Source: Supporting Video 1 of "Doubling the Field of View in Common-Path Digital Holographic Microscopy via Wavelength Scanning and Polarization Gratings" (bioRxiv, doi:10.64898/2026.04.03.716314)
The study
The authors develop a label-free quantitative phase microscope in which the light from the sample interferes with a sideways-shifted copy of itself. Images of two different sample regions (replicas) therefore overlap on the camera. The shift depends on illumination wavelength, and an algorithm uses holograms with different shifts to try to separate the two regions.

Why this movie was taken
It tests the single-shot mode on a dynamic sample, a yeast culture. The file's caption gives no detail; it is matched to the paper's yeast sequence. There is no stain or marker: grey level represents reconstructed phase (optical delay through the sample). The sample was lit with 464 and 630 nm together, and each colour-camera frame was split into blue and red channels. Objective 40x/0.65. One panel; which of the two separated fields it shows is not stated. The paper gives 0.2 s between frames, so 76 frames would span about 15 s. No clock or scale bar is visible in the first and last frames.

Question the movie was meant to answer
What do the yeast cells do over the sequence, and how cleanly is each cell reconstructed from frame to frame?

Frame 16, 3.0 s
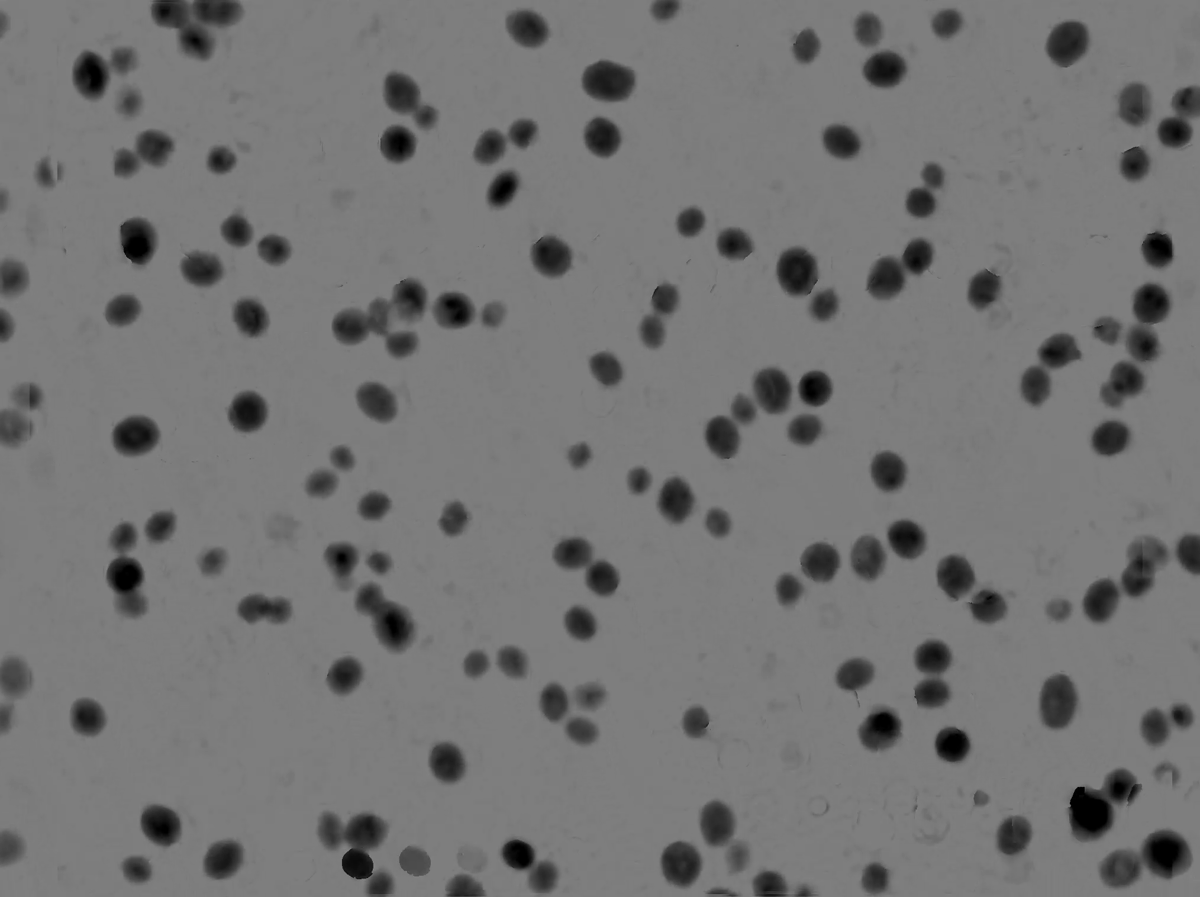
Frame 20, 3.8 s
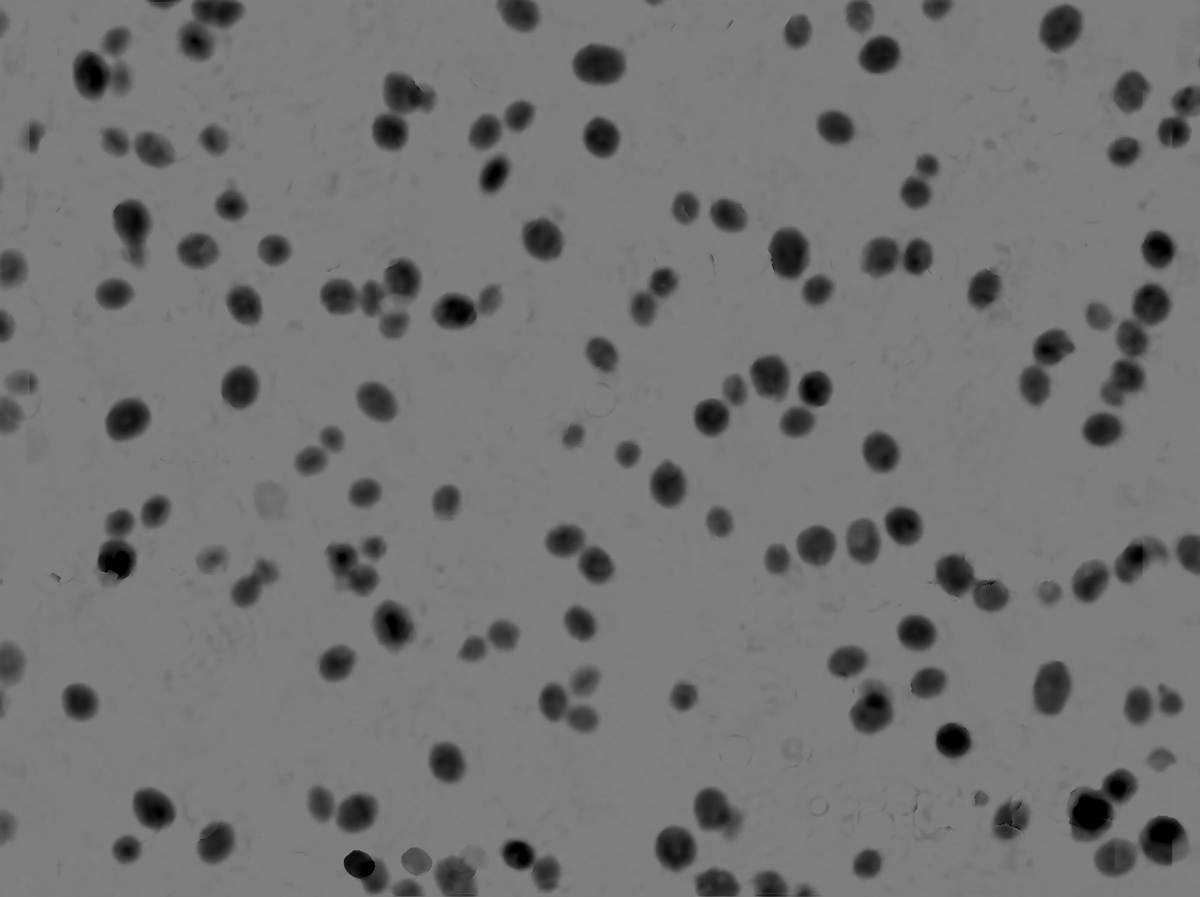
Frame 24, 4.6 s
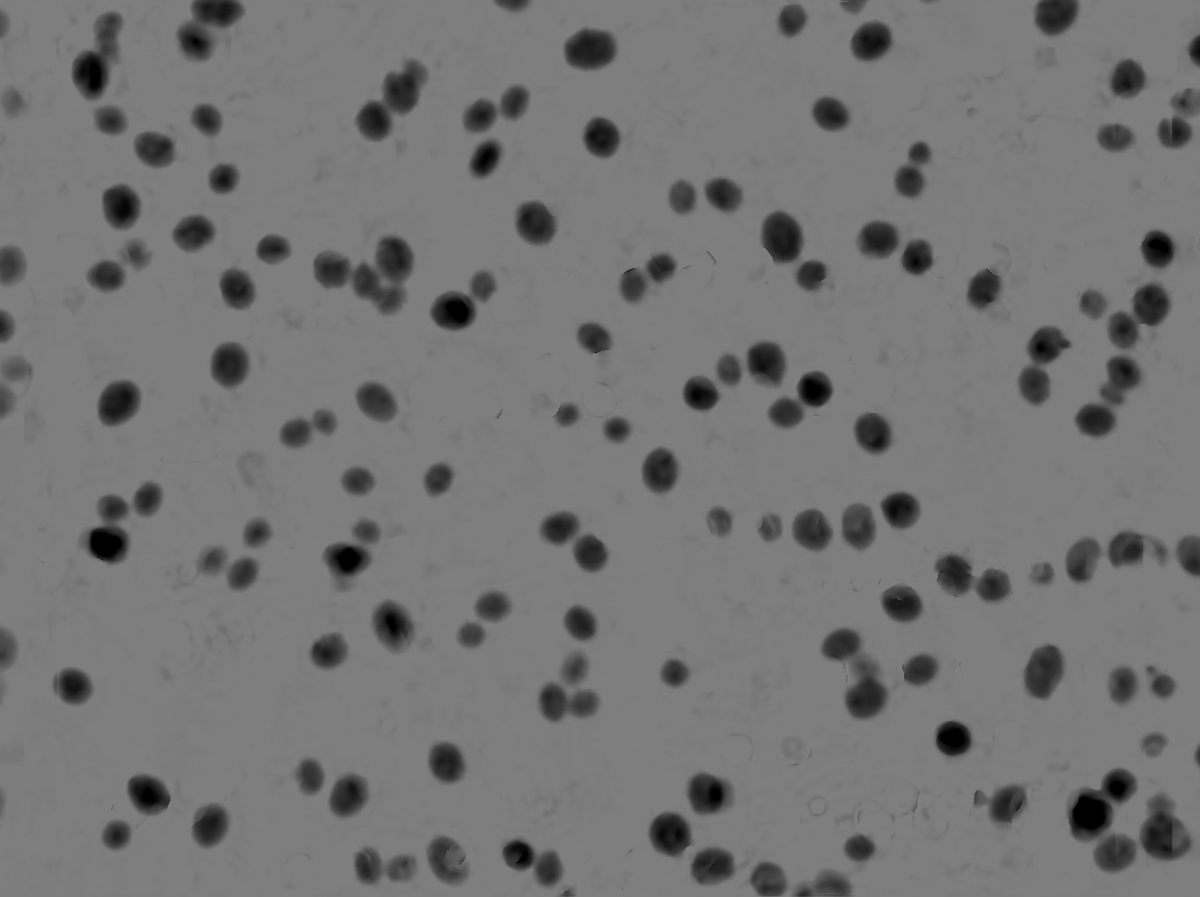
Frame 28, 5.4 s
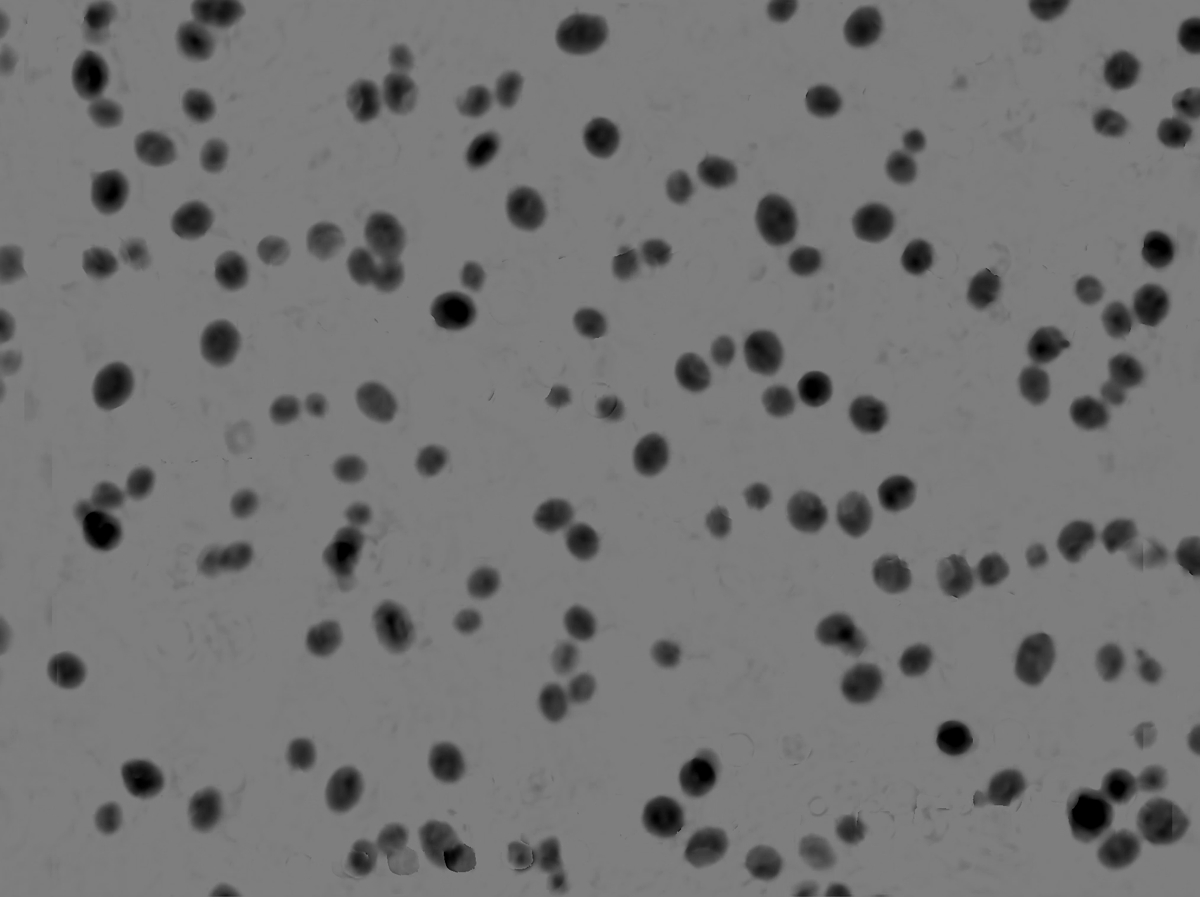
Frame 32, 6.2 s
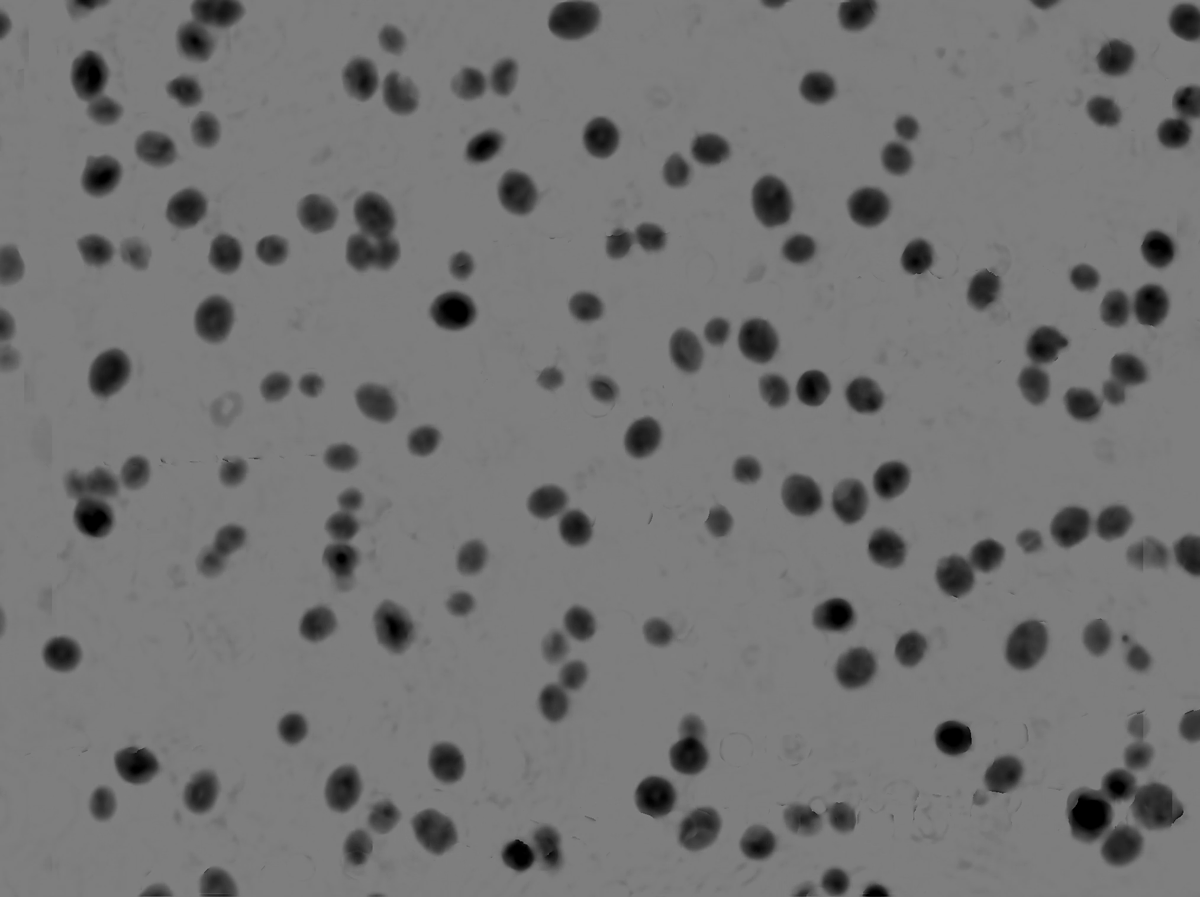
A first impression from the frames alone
Disc rows end at the distance the blue/red wavelength ratio predicts, so the artefact encodes the two replica shifts. When the source cell stays whole, the darkest disc sits about 2.7-2.8 disc spacings from it, not a whole number, and the discs step back toward the source at about 1.8 and 0.8 spacings. By eye this holds at 3.0, 6.8, 7.4, 9.8, 12.8, 13.2 and 13.6 s. Cells cut to a crescent or notch at 9.8 and 12.8 s lie near 3.8 spacings. If shear distance is proportional to wavelength and disc spacing is the difference between the two shears, 464/(630-464)=2.80 and 630/(630-464)=3.80. Inference: a phase error enters where the source's replica lies and is copied at the differential shift. The notes gave the spacing but not these offsets, which would let ghosts be predicted and masked frame by frame.

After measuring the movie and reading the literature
Ghost discs beside yeast mark the optical shift
Flat dark discs that flash beside a few dense yeast cells are reconstruction ghosts whose distance from the cell matches the smaller of the two sideways image shifts, probably because the blue phase jumps by one full wave in the cell's second image, which could not be tested directly.

Cause first: which colour fails, and why, could not be tested. There are no raw holograms, no second wavelength pair and no other movie. What can be tested is geometry, and that supports the first reader.

The yeast drift or sit stuck; nothing biological underlies the disc rows. In single frames, flat sharp-edged discs appear left of dense cells and vanish while the cells stay. They repeat every 57.2 px. In 10 of 10 cleanly segmented rows beside sources that stay whole, from three cells, the darkest disc lies 159-162 px away, 2.78-2.84 spacings. Proportionality to wavelength predicts 2.80. Two further rows gave 3.09 and 3.32 where the outline matching failed, so the merged pair and the bottom drifter agree only by eye. A notch in one neighbouring cell fits an arc 3.76 spacings from its source, against 3.80; the other notch fits are weak.

The strongest check uses the paper's Fig 9, which shows the same cells twice, as bright and dark copies. In the raw phase panel they are 163.3 +/- 1.4 movie pixels apart (15 cells); between the separated panels, 219.8 +/- 0.8 (19 cells). These lengths were read without using the discs. Their difference, 56.5 px, matches the disc spacing, and the smaller matches the row's end within 2%. The match is not perfect: the two shears give 2.89, not 2.80, and that the smaller is blue is inferred.

The reader missed a second class. Sometimes the source becomes a pale ring; the darkest disc is then about one spacing away (58-61 px, 6 of 8 frames fitted) and the row fades outward. One mechanism could cover both: blue light delayed past half a wave jumps by a full wave in one copy of the cell, and the separation step spreads the disagreement between colours in steps of the shear difference. A toy inversion with non-negative phase reproduces the positions and order of both classes for a blue error and not for a red one. It does not match everything: real discs fade faster, real sources hollow more, and the result depends on iteration number.

The paper describes shears, replicas along their difference and artefacts at large wavelength steps, but not these rows, and says the yeast were recovered without additional artefacts. Searches found no report of the geometry; the earlier algorithm paper could not be read. This is a decoded artefact, useful to users of this microscope, not a finding about yeast.

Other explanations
1. Red-channel error: about 5%. In the toy the discs fall at the wrong places; blue phase is 1.36 times larger for the same thickness, so blue wraps first (established).
2. One-colour error that is not wrapping (defocus, colour cross-talk, magnification mismatch): about 15%. It could give the same offsets; flat plateaus with sharp outlines and single-frame switching argue against it, but no raw phase excludes it.
3. Incomplete separation because parts of the object are seen in only one frame of the pair (the paper's account of Fig 5c,d): explains copies along the shear, not flicker beside stuck cells; about 5% as sole cause.
4. Real cells or budding chains: below 1%; discs come and go within 0.2 s at fixed vectors.
5. Chance match to 2.80: about 3%; Fig 9 gives both lengths independently, but only three sources were measured.

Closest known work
Nearest paper opened: the source preprint (10.64898/2026.04.03.716314). Same: optics, two shears, replicas along Delta r. Different: no disc rows, no end distance equal to a single shear, no hollow-source class, no wrapping cause. Left as new: only that geometry and its reading. Its reference 53, the R2D-QPI/MRR algorithm paper, was not found and not read; it may describe such ghosts. PMC6611769 (passages opened): single-wavelength common-path holography with sheared copies, arranged so that signal waves do not overlap; no two-shear separation. Not opened, abstracts only: PMC7552432 (unwrapping residues in holograms, a known general problem), PMC9144696 (replica overlap in common-path holography), PMC10630357 (multi-wavelength unwrapping with doubled field). Five searches found no report of these offsets, which is a limited search.

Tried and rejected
First template matching returned nothing because of a thresholding mistake; redone. The automatic flat-disc detector also picked ordinary cells and edge patches, so there is no unbiased census and row frames were chosen by eye. Pixels lost between frames as a notch test: frame 50, 85% within 21 px of the red-shear position; frame 67, 0%, confounded by cell drift over 4 frames; replaced by arc fits, of which only frame 50 is sound. Fig 9b against the movie gave inconsistent vectors because of panel borders; panels b and c were compared instead. Outline matching failed for frame 7 and the merged pair (3.32 and 3.09 spacings, not usable). Ring fits failed in frames 35 and 43, and an earlier ring test found no match in frames 2 and 35.

